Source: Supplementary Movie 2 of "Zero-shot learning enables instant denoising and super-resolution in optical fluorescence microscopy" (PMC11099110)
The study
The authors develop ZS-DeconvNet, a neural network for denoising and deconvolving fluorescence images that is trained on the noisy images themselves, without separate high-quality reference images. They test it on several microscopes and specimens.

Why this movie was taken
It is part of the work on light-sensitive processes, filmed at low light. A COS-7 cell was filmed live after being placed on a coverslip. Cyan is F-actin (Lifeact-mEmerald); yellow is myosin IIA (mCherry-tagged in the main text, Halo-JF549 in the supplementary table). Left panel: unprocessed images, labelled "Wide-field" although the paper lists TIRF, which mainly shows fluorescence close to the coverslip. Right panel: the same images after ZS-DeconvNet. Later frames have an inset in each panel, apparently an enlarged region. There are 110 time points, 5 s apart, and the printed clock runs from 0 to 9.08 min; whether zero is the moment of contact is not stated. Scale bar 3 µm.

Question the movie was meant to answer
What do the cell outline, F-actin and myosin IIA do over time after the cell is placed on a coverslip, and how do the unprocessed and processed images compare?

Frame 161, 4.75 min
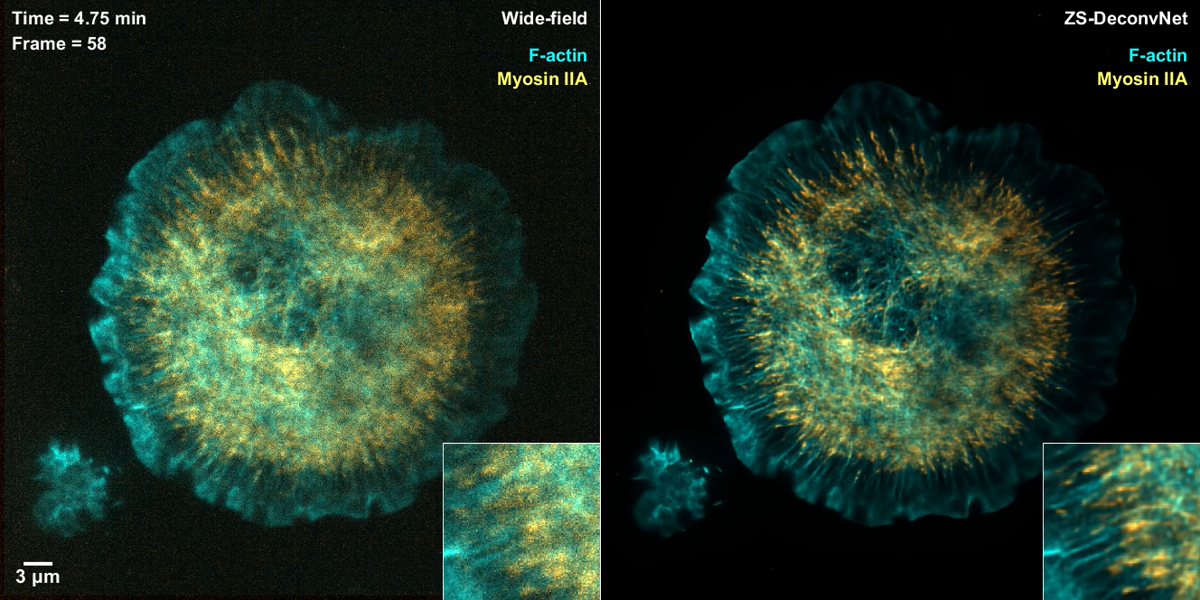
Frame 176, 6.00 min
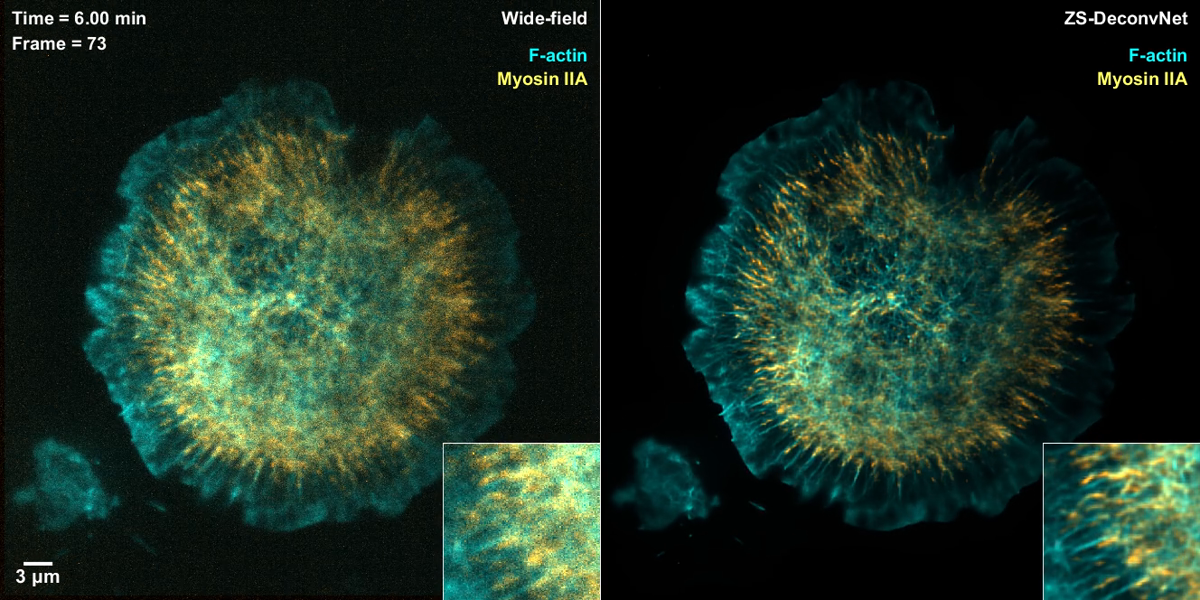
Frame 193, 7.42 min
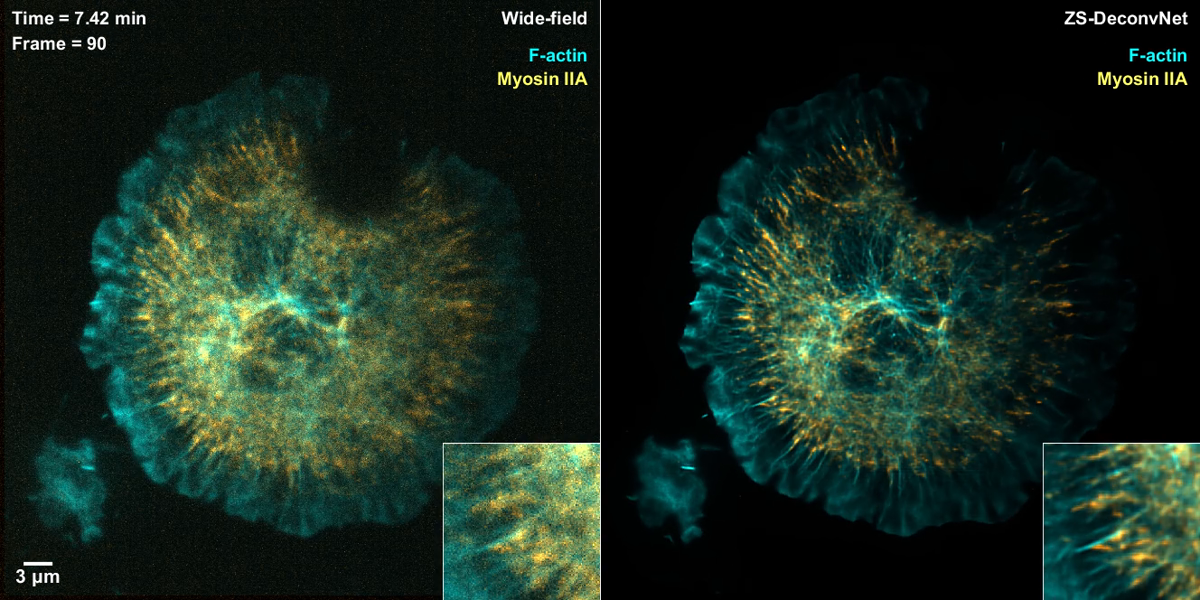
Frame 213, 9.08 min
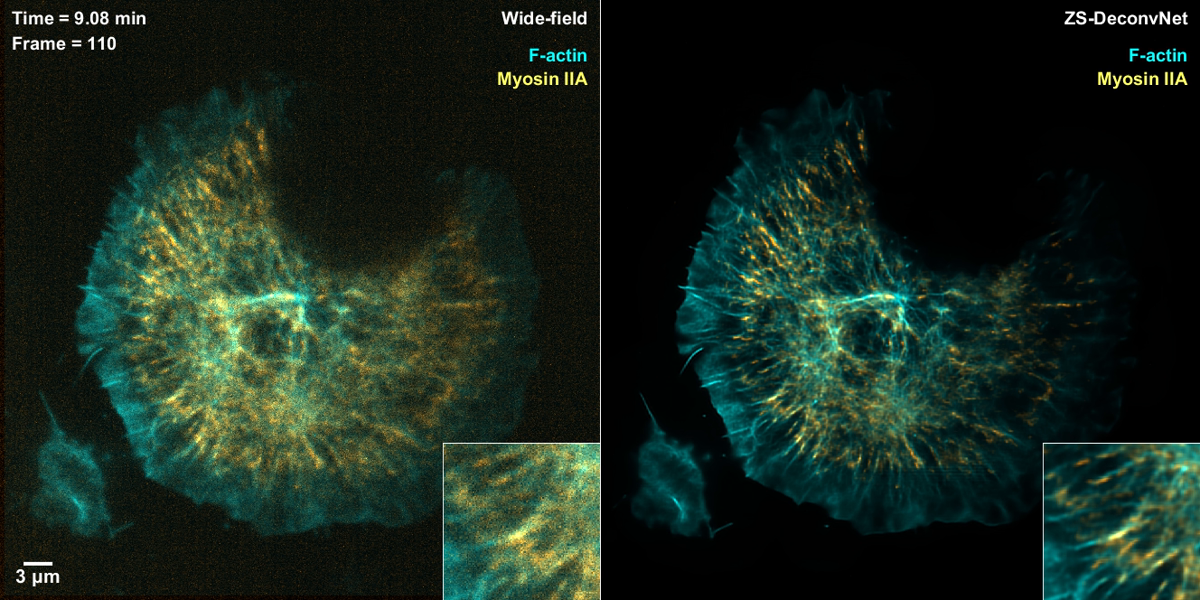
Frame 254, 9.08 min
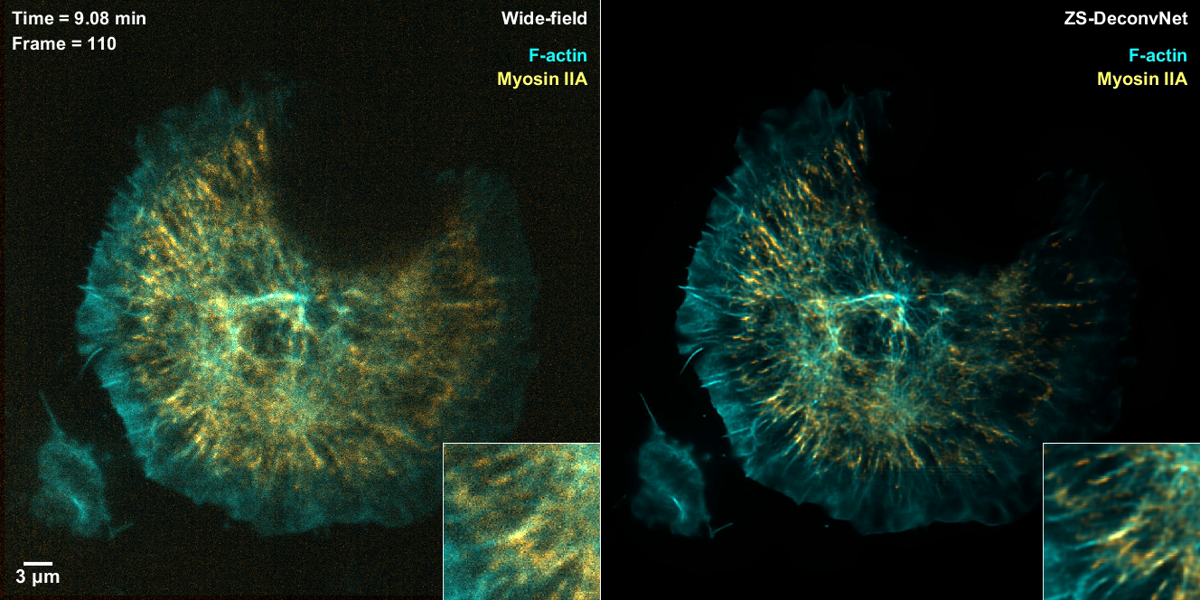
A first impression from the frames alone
A rounded front of lost TIRF contact advances into the lamella while the rest of the margin holds. Frames show one sector fading in place from about 5.0 min, becoming a gap by 6.0 min, then a smooth rounded void about 17 µm wide by 9.08 min. Its border is hazy, there is no dense concave F-actin cable, and short actin stubs linger at the old margin. The flanking horns stay attached and the opposite margin keeps protruding. Ordinary retraction would be expected to sweep a sharp, often actin-bundled edge inward. Inferred options are peeling of the ventral membrane, a fluid-filled ventral blister, or an unlabelled cell or object wedging underneath, since an untransfected neighbour would be invisible here. Local disassembly and light damage also remain possible.

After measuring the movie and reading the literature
Spreading cell may peel off along round front
In one newly landed cell, one sector goes dark in the near-glass image behind a rounded front moving at about 3 micrometres per minute, which overtakes almost motionless actin and myosin instead of sweeping them inwards; this looks like a patch lifting off the glass, but height was not measured.

In one cell out of the two spreading cells filmed, I measured one event. Its height above the glass was never recorded, and the only depth test available, comparing the two colours, came out against simple uniform lifting. The event itself is firm; its cause is not.

The cell spreads for about five minutes into a nearly round disc. Then a slit opens in the margin between the top and right lobes and the lamella behind it dims. This is in the raw images and running frames. The dark area expands inward and sideways. A circle fits its border closely; the radius grows from 3.4 to 11.1 µm while the centre drifts little, apart from one jump of the fit. The edge retreats there from 20.7 to 8.2 µm from the cell centre, whereas the other sampled margins change by about a micrometre or less. The first reader's 'keeps protruding' is therefore only weakly true.

Two measurements argue against ordinary inward sweeping. First, the front advances at about 3 µm/min, but texture ahead of it moves inward at a median of 0.02-0.24 µm/min; an imposed shift was recovered correctly, though the step size is 0.43 µm/min. Structures fade where they stand. Second, the raw edge takes 4.2 µm to rise, against 0.75, 1.07 and 2.25 µm at three other margins, and it has no bright actin rim. Isolated actin spots remained near the old margin in three sampled frames.

I infer that the underside peels away from the glass and leaves the thin illuminated layer. Early in the same movie, dark zones with actin islands fill in place as the gap closes, which shows by eye that non-contact could look like this.

Against this, myosin fades slightly before actin and over a shorter distance, fine structure shows no blurring ahead of the loss, and nothing shows that cell remains overhead. Disassembly in place and an obliquely rolling retraction therefore remain open. The fitted centre argues against an object sliding in, and the early slit against a sealed blister, but neither is decisive. Light as a trigger is untested.

The paper does not report it in what I read: Fig. 2b stops at 320 s, about when the gap begins. Movie 3 showed no such void in sampled frames. The nearest opened relative is the dewetting hole in endothelium, which carries an actomyosin cable. What is new is the description of one rimless front, probably an instance of adhesion failure, a known kind.

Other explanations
1. Lateral retraction with a thick, oblique or rolling edge (about 18%). For: margin void, stubs like retraction-fibre remnants, soft edge. Against: texture ahead is nearly stationary, no pile-up, no rim or cable. Needs a membrane marker; cannot be run here.
2. Unlabelled cell or object wedging beneath (about 10%, within the 70%). For: round outline; it would be invisible. Against: fitted centre lies inside the old margin and drifts little while the radius grows, though the fit jumps once. Needs phase contrast; cannot be run.
3. Sealed fluid-filled ventral blister (about 5%, within the 70%). For: growing circle, lingering rim spots. Against: loss involves an early slit through the margin.
4. In-place disassembly with membrane still on the glass (about 12%). For: structures vanish in place; myosin going slightly before actin and its shorter e-fold fit this at least as well as uniform lifting. Against: a circular front removing both labels together with a broad graded edge. Needs a membrane marker; cannot be run.
5. Light damage as trigger: 2 and 10.8 W/cm2; other sectors hold, but contribution cannot be excluded without changing dose.
6. Focus, drift, bleaching, display scaling or network: not the main cause, because the void is in the raw panel while other margins stay in place and narrower in the same frames. Frame-to-frame red offset changes limit myosin photometry.

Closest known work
Nearest opened: PMC5490010 (passages), transendothelial macroaperture tunnels under cellular dewetting theory. Same: a rounded opening growing in a flat cell. Differs: closed hole through endothelium under low RhoA activity, encircled by an actomyosin cable; here an opening at the margin, with no rim or cable. What is left as new is only the description of one event: front speed, graded rimless edge and near-stationary cytoskeleton ahead.
PMC2684528 (opened, passages): Nudel loss weakens nascent adhesions and edges shrink. Same kind: edge withdrawal from poor adhesion. Differs: knockdown, edges with robust adhesions and bundles, no front kinetics in passages read.
PMC12632835 (opened, passages): epi-CARS of membrane-glass distance at leading and retracting edges after mitosis; no propagating circular front in passages read.
PMC6240104 (opened, passages): multi-angle TIRF, method only.
PMC10656516 (opening seen only): osmotic microlumens in adhered vesicles, closed pockets.
PMC8942371, PMC3086868 (openings seen only): protrusion-retraction cycles; adhesion-dependent keratocyte shape.
Established knowledge: poorly adhering lamellipodia lift and ruffle, and contractile cells peel from weak adhesions.

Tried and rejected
Myosin surge as trigger: myosin in the 300-330° sector rises 72→92 at 4.3-5.2 min just before loss, but 60-120° sectors also rise without detaching; not specific. Colour comparison as depth test: against simple lifting, undecidable because of offsets and label distribution. Haze as proof of cell overhead: reaches background 5-7 µm out, uninformative. Fine-structure contrast as defocus test: flat with depth inside the void edge (about 0.11-0.13 for actin), so no blurring ahead of loss was shown; its higher values at ordinary margins are largely their rim. Literature queries on peeling, underlapping cells and variable-angle TIRF gave nothing closer.

